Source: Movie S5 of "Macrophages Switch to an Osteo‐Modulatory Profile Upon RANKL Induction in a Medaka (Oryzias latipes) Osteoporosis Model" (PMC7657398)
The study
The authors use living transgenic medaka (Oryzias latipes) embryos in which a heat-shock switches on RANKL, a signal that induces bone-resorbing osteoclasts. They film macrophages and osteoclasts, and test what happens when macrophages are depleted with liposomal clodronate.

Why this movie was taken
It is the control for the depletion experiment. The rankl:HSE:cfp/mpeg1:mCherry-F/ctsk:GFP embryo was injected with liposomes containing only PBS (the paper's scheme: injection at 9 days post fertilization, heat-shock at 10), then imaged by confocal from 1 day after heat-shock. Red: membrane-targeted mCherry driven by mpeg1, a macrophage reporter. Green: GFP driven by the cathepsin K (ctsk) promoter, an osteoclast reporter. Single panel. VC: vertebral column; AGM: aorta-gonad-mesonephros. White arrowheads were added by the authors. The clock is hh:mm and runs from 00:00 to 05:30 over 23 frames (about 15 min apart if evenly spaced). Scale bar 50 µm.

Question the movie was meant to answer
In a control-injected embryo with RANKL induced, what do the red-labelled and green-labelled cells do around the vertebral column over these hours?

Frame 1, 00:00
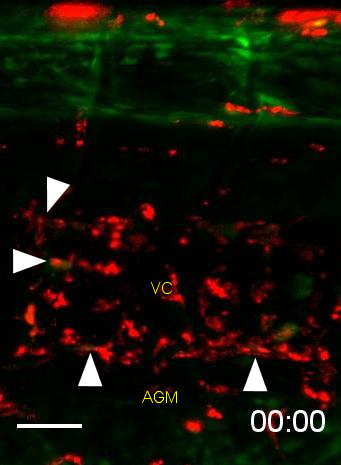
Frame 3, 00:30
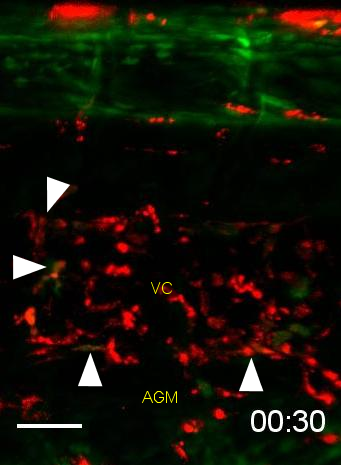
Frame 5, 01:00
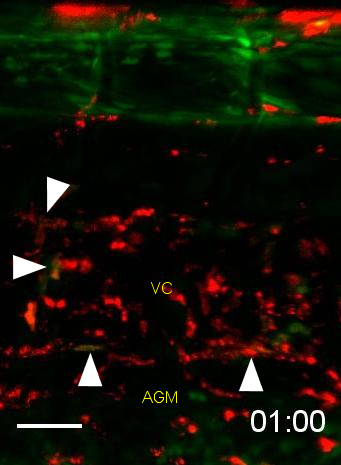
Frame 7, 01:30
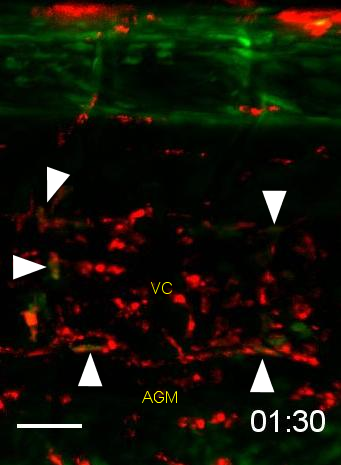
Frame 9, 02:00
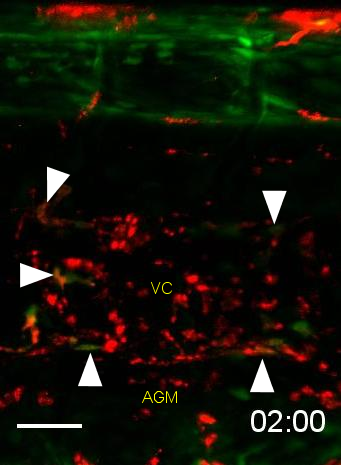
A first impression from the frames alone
Ctsk-positive cells arise at two repeated axial levels, although macrophages occupy the region between. The frames show dorsal, lateral and ventral ctsk-positive cells at a left level and a right level, roughly 150–170 µm apart. The middle stretch keeps mpeg1-positive cells but almost no ctsk. Both levels lie roughly below the two upright structures in the fibrous dorsal signal, which suggests register with segmental anatomy. A heat-shock RANKL signal is expected to be broad, so macrophage access alone does not explain the pattern. Inference: a segmental cue, such as mineralized arch bases or local stromal factors, may permit differentiation or retention.

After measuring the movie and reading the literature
Bone-eating cells form in vertebra-spaced patches
After a bone-loss signal is switched on throughout a young fish, bone-resorbing cells appear in two patches, probably on two neighbouring vertebrae, and not between them although macrophages are there; the authors already show this vertebra-by-vertebra pattern, and here the two patches are not one vertebra apart.

What cannot be tested here comes first: the movie has no bone stain, no RANKL-CFP channel and no depth, so the cause of the pattern stays open. Two parts of the first reading, repeat at one axial level and register with the dorsal uprights, went against it.

The movie shows a control embryo in which heat-shock RANKL draws macrophages to the vertebral column, where some turn on ctsk. The main observation holds. Of 15-19 green fragments late in the movie, none lies between 90 and 165 um from the left edge. Green rises four- to fivefold on both sides and stays at zero in the middle in 22 of 23 frames, though red fills 11-15% of it. At the lowest thresholds without red exclusion some green appears.

Macrophages form two blocks with a narrow gap at 135-138 um, which suggests two vertebrae about 118 um apart and a disc. That is inferred. The ctsk maxima are 167 um apart, longer than the pitch here, in S2 and S4 (110-130 um), and in S3 (138-150 um). Their offsets from the dorsal structures differ in sign. So the two patches are on neighbouring vertebrae but probably not at the same place on each.

Both other movies with clear osteoclasts show ctsk clusters and green-poor gaps. The depleted embryo has no column green in 23 of 23 frames. One result went against my first explanation: S4 gaps hold macrophages, at 14.8-17.4% of area late, so exclusion of macrophages from discs does not explain the lack of ctsk. The first reader's point that access alone is insufficient is thus supported, subject to unknown depth.

The paper already has the substance. It reports macrophages at mineralised vertebrae rather than discs, says RANKL is ubiquitous, and proposes a cue from osteoblasts or matrix. Fig. S1B shows osteoclasts at vertebral borders and arches, none in the disc, with macrophages wider spread. Fig. 3C and D show the pattern in the same Lipo-PBS condition, with later lesions mostly near one end of the vertebrae. PMC4770141 describes similar osteoclast placement.

What remains is one macrophage-rich, ctsk-free part of one probable vertebra, 92-130 um. It may be later conversion, chance, phagocytic macrophages or a finer cue. A bone-stained time course over several vertebrae would decide. The finding is ordinary.

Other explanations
1. A cue finer than the vertebra (arch base or vertebral ends). For: the 92-130 um block in S5 has 25-34% of red and almost no green; S3 ctsk at 161 and 242 um, apparently two ends of one vertebra; lesions near one end in Fig. 3D. Against: S4 has ctsk along the centrum later, so this may only be early order; the right S5 cluster is at a different part of its vertebra from the left. About 30% as a contributor.
2. Uneven RANKL. The authors call it ubiquitous; no CFP data seen. About 5%, not tested.
3. Depth: red in the middle may not be at bone depth, or osteoclasts may lie out of focus. Not testable on projections. About 10%.
4. Chance clumping. Sets the exact 167 um offset with about 40% chance; unlikely for the segmental pattern because S3, S4 and Fig. 3C repeat it.
5. Bleed, drift or scaling. Does not create the empty middle.
6. Two levels at the same position with a longer true pitch (138-150 um, as in S3). Would reduce but not remove the mismatch. About 15%.

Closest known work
PMC7657398 (opened; source): same segmental osteoclasts, disc exclusion, ubiquitous RANKL and a proposed bone-derived cue. What is left is only the position of early ctsk within a vertebra, from one embryo. PMC4770141 (opened as passages): nearest other paper; same RANKL line, ectopic ctsk cells covering vertebral bodies and neural arches at 11 dpf; no macrophage channel in those passages. PMC8911226 (opened as passages): same model, osteoblast-progenitor Mmp13b at arches and notochord surface needed for osteoclast activity, not formation. PMC7431079 (Cxcl9l/Cxcr3.2): tried, not in the open collection, so known only as cited in checks.

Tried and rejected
Equal-pitch reading: 167 um against about 118 um here (110 in S2, 120-130 in S4, 138-150 in S3), so not supported at any of these. Register with dorsal structures: offsets differ in sign. My own stronger claim that osteoclasts follow macrophage exclusion from discs: weakened, since S4 gaps contain macrophages. Bleed and thresholds: tested; low thresholds without red exclusion give up to 4.2% green at 92-130 um. First red mask for S3 was too strict, replaced in a check: early red is 11.8% both in the 34-162 um green-poor stretch and where green is high; late 1.6-2.5% against 2.1%. Two scripts failed before giving data. No random-placement test: cells are clumped and too few vertebrae are in view.

